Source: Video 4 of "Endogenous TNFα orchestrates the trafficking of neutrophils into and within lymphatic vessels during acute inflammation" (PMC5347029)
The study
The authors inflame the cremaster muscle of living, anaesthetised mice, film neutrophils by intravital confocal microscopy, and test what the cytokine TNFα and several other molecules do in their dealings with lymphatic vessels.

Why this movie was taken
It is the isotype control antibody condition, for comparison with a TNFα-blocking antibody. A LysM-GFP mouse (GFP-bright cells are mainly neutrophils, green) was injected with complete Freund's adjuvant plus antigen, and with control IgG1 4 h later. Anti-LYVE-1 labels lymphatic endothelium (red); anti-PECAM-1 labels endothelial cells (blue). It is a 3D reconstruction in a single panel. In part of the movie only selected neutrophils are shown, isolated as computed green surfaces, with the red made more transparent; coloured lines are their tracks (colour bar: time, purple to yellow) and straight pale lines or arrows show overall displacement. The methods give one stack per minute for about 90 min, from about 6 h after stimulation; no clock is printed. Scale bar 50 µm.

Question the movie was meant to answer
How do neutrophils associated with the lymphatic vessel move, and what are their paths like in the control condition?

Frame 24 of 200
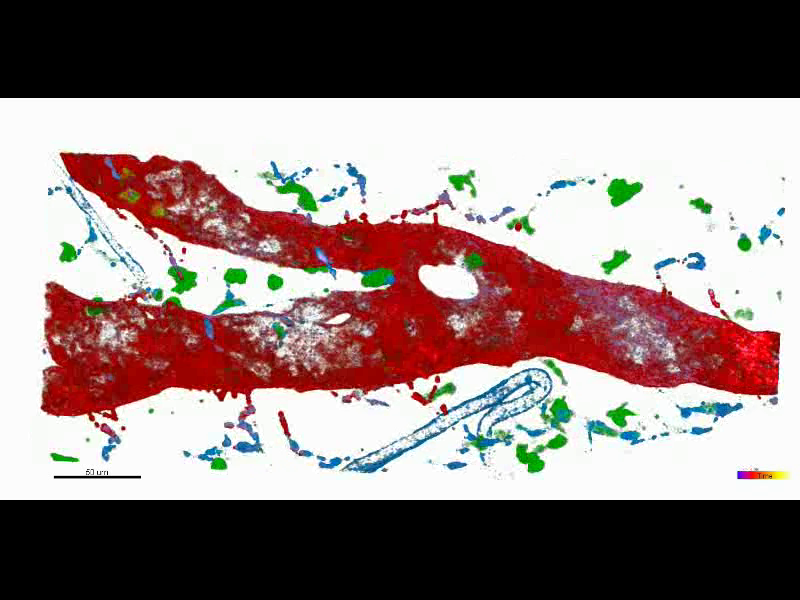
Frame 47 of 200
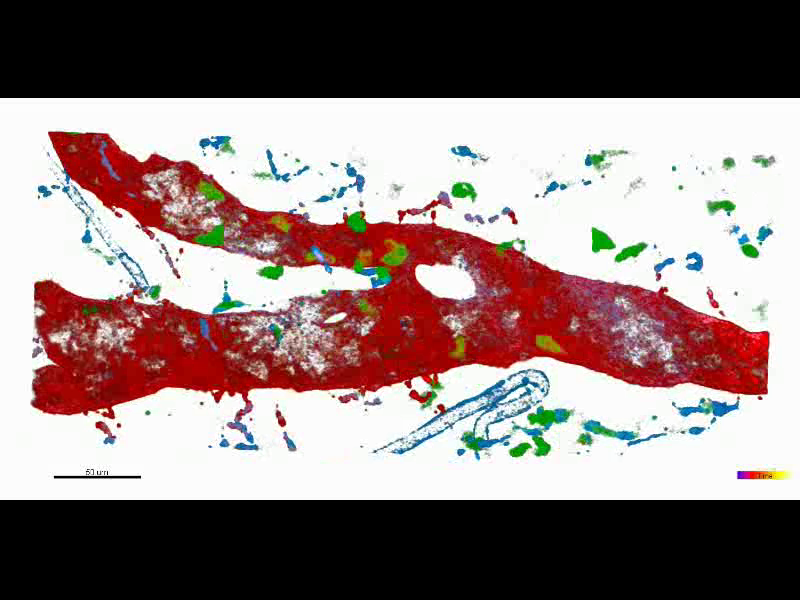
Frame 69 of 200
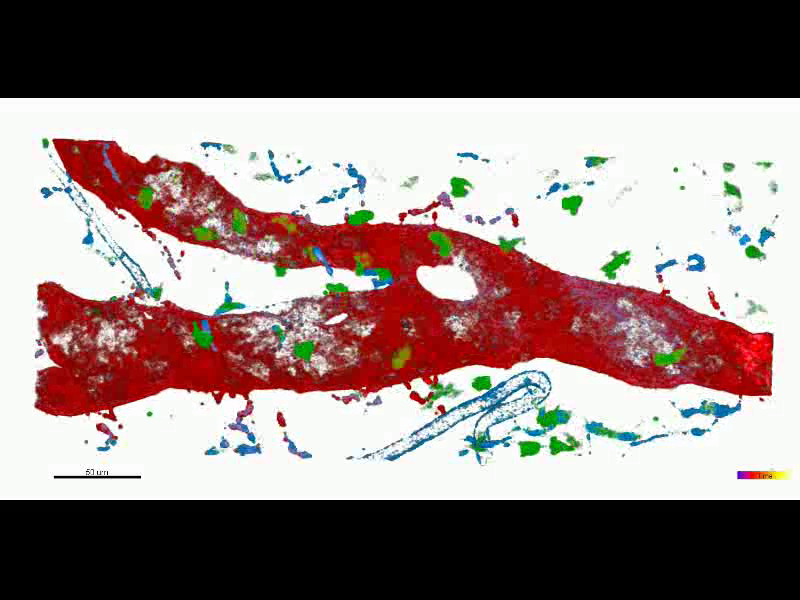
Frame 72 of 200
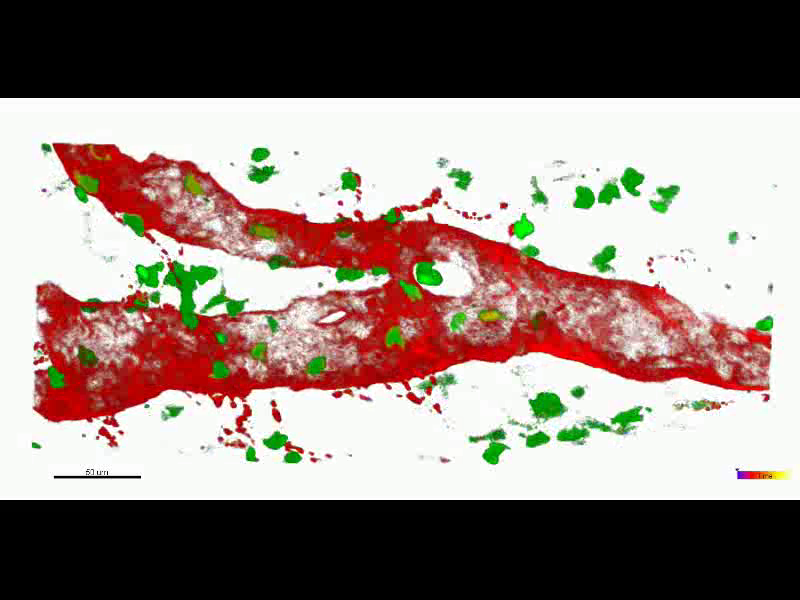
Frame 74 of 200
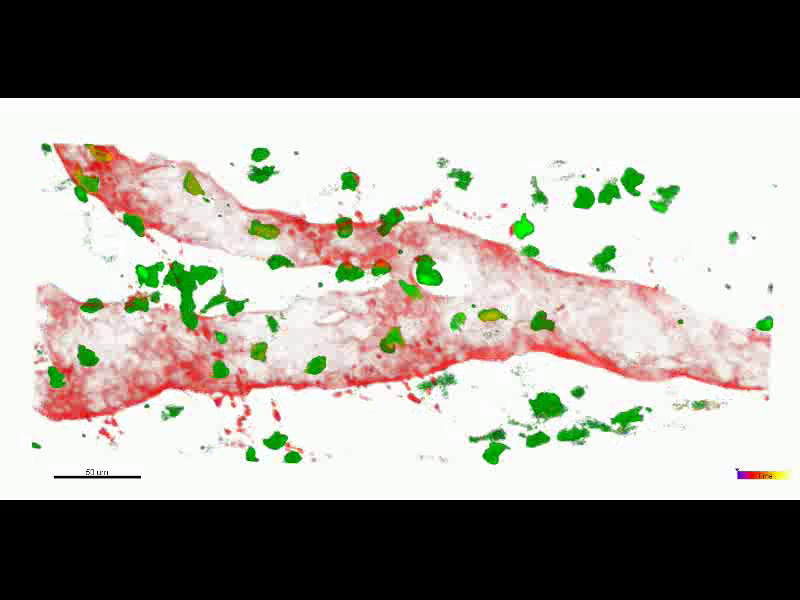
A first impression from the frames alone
An untracked neutrophil appears to crawl from the trunk back to the junction while the tracked cells run the other way. Seen in sampled frames: a partly LYVE-1-blended GFP cell lies at the far end of the trunk (frame 37), mid-trunk (42), near the junction (47), then beside other cells at the outer wall of the lower branch (52). These steps are each about 50-70 µm, roughly 175 µm in all. If this playback spans about 90 min, that is near 8-9 µm/min, a plausible crawling speed. Matching cell positions suggests frames 37-52 show about the same period as replay frames 135-156, when tracked cells approach from the branches. Inference: neutrophils converge on one patch from both sides, so a local attractant or retention site explains the pattern better than flow toward the trunk. The notes mention no such cell, and the tracked selection leaves it out, so the apparent bias toward the trunk may be partly a selection effect.

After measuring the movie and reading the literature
One lymphatic neutrophil crawls opposite to its neighbours
In a living mouse's inflamed muscle, one white blood cell that the authors did not highlight crawled about 0.14 mm along a lymphatic vessel in the opposite direction to its three highlighted neighbours, a single example of the wrong-way minority the paper already counts.

Three things this movie cannot test come first: lymph flow was not measured, the rendering gives no depth, and no attractant was labelled. So the cause of what follows is unknown, and the count is one cell.

Neutrophils that enter a lymphatic vessel do not simply wash away; they crawl on its wall. The movie highlights three cells creeping from two branches toward a shared trunk, the direction the authors treat as flow. The first reader noticed an unhighlighted cell going the other way.

That cell is real. The opening pass holds each stack for two frames. In six of the seven stacks at frames 36-48 one strong green object lies in an otherwise empty trunk; at frame 38 it is faint. Before touching another cell it covers 161 µm of path and 140 µm net. Tracked cells match between the two passes along one diagonal, confirming the first reader's time alignment. If the replay spans 90 min, the run takes about 16 min at 10 µm/min. All seven points lie inside the vessel outline, and its colour is closer to the highlighted cells (median ratio 0.93 versus 0.82) than to outside cells (0.29), although the ranges overlap. While it moved backward the highlighted cells moved forward or stayed put in all six intervals, so the tissue or image did not simply shift.

It is not exceptional as movement. Sampled at the same intervals, the highlighted cells reach 111, 129 and 133 µm in their best 16 min, and 36 of 121 overlapping windows are at least as straight.

The first reader's cause, a local attractant or retention site, is weak. Two of the three highlighted cells are near the patch when the recording ends, so ending there means little; one moved past it. After contact a cell of similar colour appears further upstream, but the cells fuse at frame 50 and identity is lost.

The ordinary account is already in the paper. About 32% of neutrophils in control vessels crawl against flow, and in control movie 6 one authors' track runs some 110 µm opposite to its three neighbours, so backward cells are not hidden. The selection point holds for this display only: Fig. 5a shows no track along the trunk. Whether this cell is among the 280 analysed cannot be told.

What remains is small. Its net run exceeds the longest backward arrow in Fig. 5b, about 100 µm, and the paper's anti-flow means, but it is a segment picked because it stood out. Tracer, z sections and all tracks would decide it.

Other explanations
Probabilities are for separate questions and need not sum to 1.
1. Local attractant or retention at the junction patch: about 7%; untestable here. For: the cell meets a tracked cell resting near (458,350) at replay 148-158. Against: two of three tracked cells are near the patch when the recording ends, so ending there is forced; one passed to x = 497; at frame 56 a cell of luminal colour lies further upstream (410,357), compatible with moving on, though identity is lost at contact.
2. Crawling on the outer or far wall: about 12%. Against: 7 of 7 points inside the outline and colour. For: colour overlap, no z.
3. Several cells linked by mistake: about 5%. Against: single strong candidate in 6 of 7 stacks. Weak point: frame 38.
4. Passive backflow: about 4%. Against: in all 6 intervals the tracked cells moved trunkward or stayed put (-3 to +28 µm along x) while this cell moved -10 to -47 µm; crawling cells may however resist flow. The 47 µm step at 44-46 (about 16 µm/min) could include a push.
5. Flow really runs the other way: about 5%; not measured.

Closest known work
Nearest, opened: PMC5347029 (source). Same: neutrophils crawling against flow inside cremaster lymphatics, counted and plotted. Left as new: only this one undrawn cell, with a net run longer than the plotted backward arrows.
Opened passages: PMC8161367, dendritic cells and T cells patrol lymphatic capillaries, dendritic-cell movement about 20% downstream; other cells and tissue. PMC6440485, dendritic and T cells patrol, arrest and cluster in ear-skin lymphatics. PMC8393351 and PMC6546724, reviews citing the source paper's crawling; no retrograde case in the passages read.
Abstract only: PMC4479041, neutrophil egress through lymphatics; PMC10503216, neutrophil crawling against flow with ICAM-2 in endothelial diapedesis.

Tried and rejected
Calling the run exceptional: with equal sampling, all three tracked cells have straighter windows and nearly as long ones, so I withdrew it. Frames 1 and 68-69 are still renders repeating the stacks at 52-53 and 42-43; no step depends on them. Reading the clock from the colour bar failed because the crop fell in the black border; measuring the movie 6 scale bar failed the same way, so its 110 µm is read by eye from the plotted frame. The first junction-cell listing was cut off at frame 60 and redone. Tracked-cell paths were linked by hand from surface centroids; early stretches of the two upper-branch cells are omitted. Following the cell after frame 50 was abandoned because it fuses with a resident cell. The resident's surface is last seen at replay 158; at frame 58 a bright unblended cell (ratio 0.29) lies at the wall. It may have left the vessel; unproven.

